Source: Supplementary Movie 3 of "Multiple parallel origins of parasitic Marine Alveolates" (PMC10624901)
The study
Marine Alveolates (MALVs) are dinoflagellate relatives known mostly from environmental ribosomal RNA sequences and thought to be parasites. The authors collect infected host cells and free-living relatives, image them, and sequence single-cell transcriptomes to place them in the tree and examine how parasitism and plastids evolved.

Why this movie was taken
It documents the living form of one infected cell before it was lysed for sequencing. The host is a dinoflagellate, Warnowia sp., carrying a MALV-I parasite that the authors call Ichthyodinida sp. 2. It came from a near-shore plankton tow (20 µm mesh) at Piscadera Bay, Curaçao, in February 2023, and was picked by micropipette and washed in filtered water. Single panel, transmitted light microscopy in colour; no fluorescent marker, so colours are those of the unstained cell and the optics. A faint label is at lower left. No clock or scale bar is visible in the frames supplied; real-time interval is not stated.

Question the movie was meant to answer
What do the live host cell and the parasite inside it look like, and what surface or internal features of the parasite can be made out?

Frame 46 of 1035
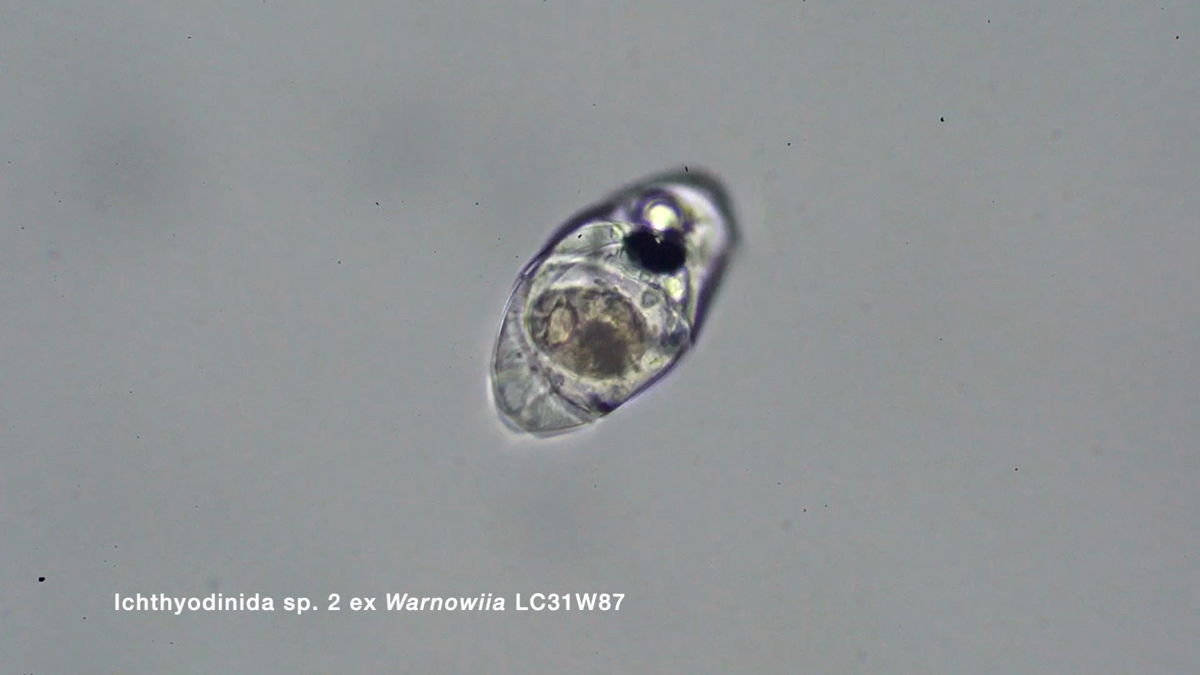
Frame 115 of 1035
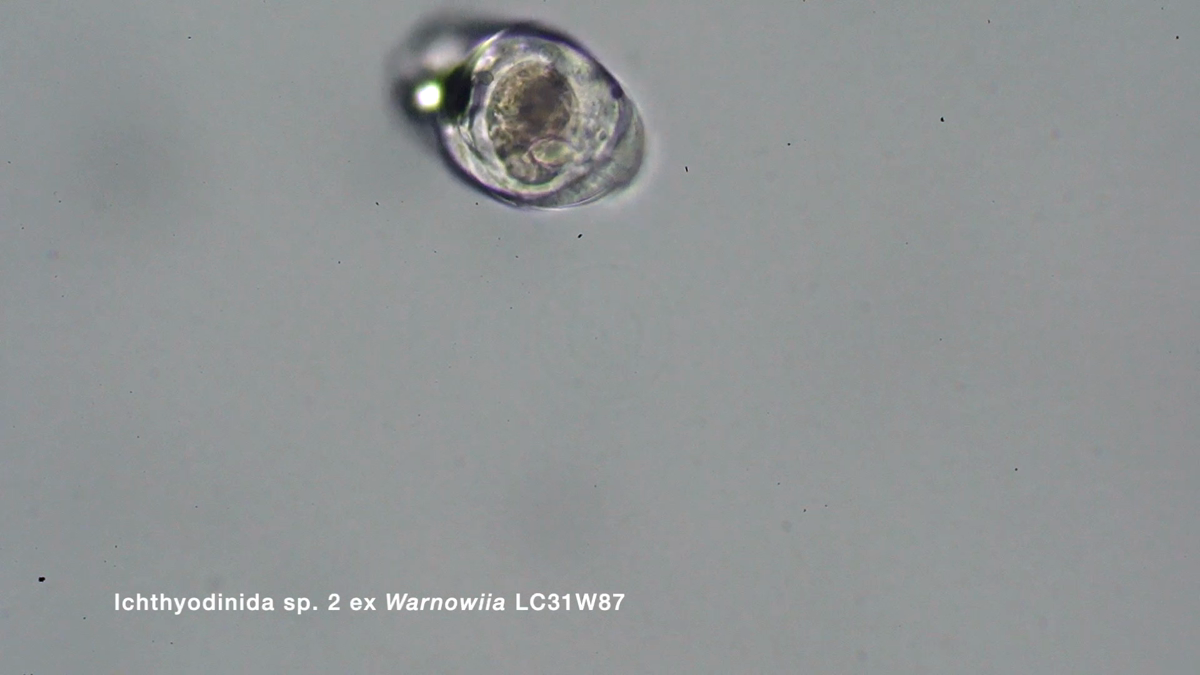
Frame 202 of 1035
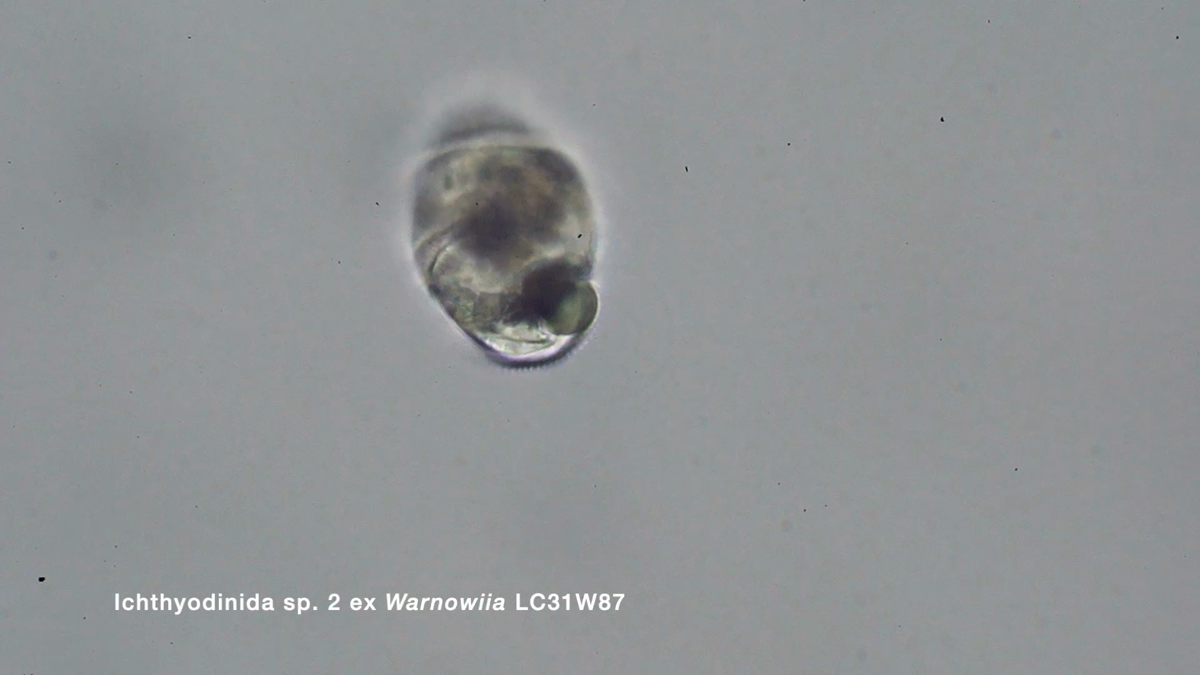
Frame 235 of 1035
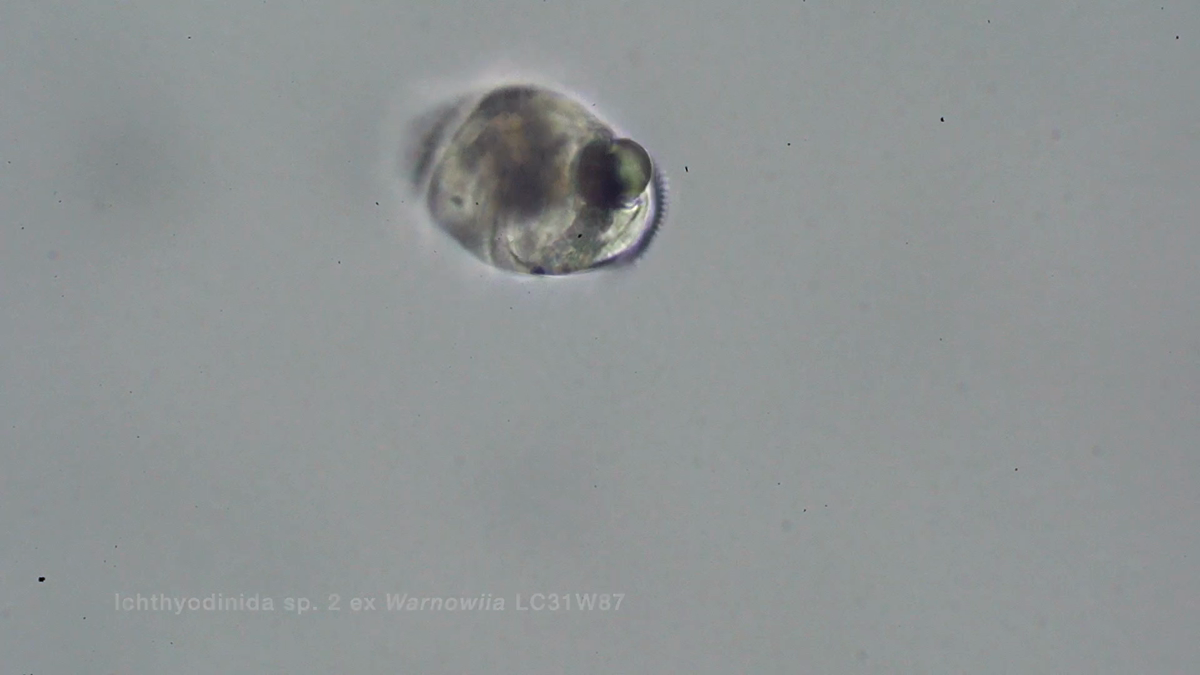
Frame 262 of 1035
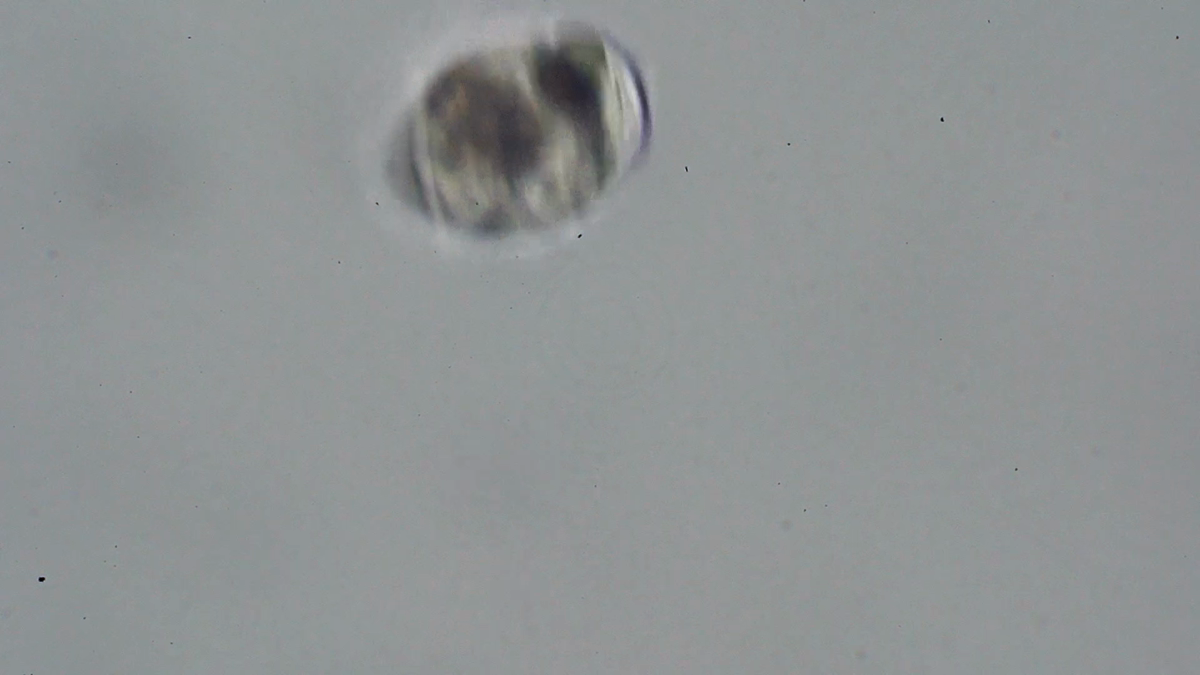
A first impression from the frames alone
A walled clear compartment recurs inside the boundary of the brown body: body within a body. Seen: a smooth-edged clear compartment with its own small contents sits at one side of the brown mass. It recurs in separate passes, and in the best late views it seems to lie within the same rounded boundary. Inference: it could be a parasite nucleus or vacuole, a reserve body, or a digestion remnant. A less expected option is that it is the young parasite, lying against or inside a host food vacuole that supplies the brown material. The movie's label does not say which compartment is the parasite, so the usual reading (brown body = parasite) is untested.

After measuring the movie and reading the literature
Glassy lump bulges from the supposed parasite
In the one infected cell filmed, a clear, light-bending lump sits at one end of the brown body that the authors call the parasite, and from some sides it looks pointed or blocky and bulges out; this fits a storage grain or food remnant better than a nucleus or a young parasite, but no test in the film or the paper shows what it is.

What cannot be tested comes first: no stain, probe, electron microscopy or true focus stack of this cell was found, so neither the pale compartment nor the brown body can be identified from the film. Everything below is one cell in one movie.

The film shows a swimming, eye-bearing dinoflagellate, Warnowia, with a brown ovoid body that the authors label as a MALV-I parasite. The first reader noticed a clear compartment inside it and asked whether that could be the parasite instead.

The compartment is real. It appears in 6 of 6 clear intervals, always at an edge or end of the brown body, and moves with the cell. But 'inside the boundary' is only one view. In 4 of 6 intervals it extends beyond the brown outline, and in 2 of 6 it can be followed from outside to inside: a dome at frames 623-653 becomes the compartment at 669-679, and a pointed block at 877-897 becomes the oval at 963-1003. Corners or points show in 3 of 6. At least two pale bodies are present in 2 of 6, so the description may merge them.

Its optics suggest, without proving, a dense body. In one event it brightens 2.0-fold, more than four control discs, but one brown disc brightens 1.6-fold and rotation and focus change together. I favour a reserve grain or hard food remnant, partly embedded (about 55%). Corners and protrusion count against a nucleus, a watery vacuole or a young parasite; its smooth oval outline at 971-983 and its small bright contents count the other way.

Is the brown body the parasite? The paper says so: the arrow in Fig. 2d points to its edge, with the pale compartment visible and unlabelled, while the text concedes insufficient resolution. A smooth wall and a groove-like midline in one interval (451-475) support the label. Mixed contents would also suit a food vacuole, warnowiids hunt prey, and infections of dinoflagellates by related parasites often go unseen. The body is browner than the other two MALV-I cells, but that measure failed its control in 1 of 5 frames, where clear cytoplasm read equally brown. I keep the authors' label at about 60%.

Neither other MALV-I movie shows such a lump (0 of 2), though both hold larger, probably later parasites. The nearest paper I opened is the source itself; what is new is a fuller description of an inclusion it pictures, and a caution about one label. It is probably an ordinary inclusion, and a probe or DNA stain on similar cells would settle it.

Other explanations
For the pale compartment:
Host body (starch, lipid) merely overlapping, about 15%. For: outside the brown outline in some views. Against: always at its edge; edges run into the body at 313-327; shared outline at 677-679.
Parasite nucleus, about 10%. For: size, smooth oval at 971-983. Against: corners, protrusion; in sp. 1 (1 cell) the nucleus is central.
Watery vacuole, about 8%. For: clear, smooth in some views. Against: corners, and flaring bright in a focal state where the host eye lens is also bright (1.70). The eye lens stays bright throughout 645-683, so it does not fix the sign of focus.
Young parasite itself, about 7%. For: own edge and contents. Against: angular, glassy; no groove seen.
Other, about 5%.
For the brown body:
Host food vacuole with prey remains, MALV-I elsewhere or unseen, about 30%; both together in one compartment, about 10%. For: mixed brown, dark and glassy contents; red-blue excess 0.13-0.18 of background against 0.026-0.033 in sp. 1 and 0.003-0.012 in sp. 3. Against: the same colour measure fails its control at frame 97, where clear host cytoplasm reads 0.12-0.16 against 0.15 in the brown body; at frames 61, 655, 671 and 1003 brown is 0.09-0.20 and cytoplasm -0.01 to 0.06. Brownness therefore holds in 4 of 5 frames and is weak evidence, across species and stages. Also against: MALV-I sequence came from this cell, picked as infected.
Host nucleus as the compartment: unlikely; a large clear oval lies separately in the front half at 585-621, inferred to be the nucleus.

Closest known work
Nearest: PMC10624901 (source, opened). Same cell, same body visible in Fig. 2d. Left as new: only the description that the pale body protrudes and is angular, in 1 cell, and the note that parasite identity is not localised.
PMC11468006 (opened): MALV-II/perkinsid infections; 5 of 14 infected cells recognised by microscopy; one Amphidinium with an ambiguous red area. Same difficulty of matching inclusion to sequence; different parasite group, no glassy body.
PMC13560084 (opened, passages): warnowiids are predators and one cell had transcripts from recent prey; no such inclusion.
PMC2694157 (opened, passages): Warnowia nucleus in middle or upper half; supports a separate host nucleus.
PMC4348419 (opened, no match for food, prey or vacuole).
Euduboscquella morphology papers cited by the source did not turn up in searches and were not read; they could already describe such inclusions.

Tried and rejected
Red-minus-blue as a marker of brown content: failed its cytoplasm control in 1 of 5 frames (97), so downgraded. Brightness as proof of high refractive index: downgraded, because brown discs also brighten (1.2- and 1.6-fold) and the eye lens, bright throughout, gives no focus direction. Compartment colour: its red-blue excess drifts from 0.02 to 0.17 as brown overlaps it, not used. Brown-body area by threshold: unstable with focus, used only for centring crops. A check compartment discs: those at 413-455 missed or mixed with dark pigment and are discarded. No geometric reconstruction of the object in host coordinates was made.

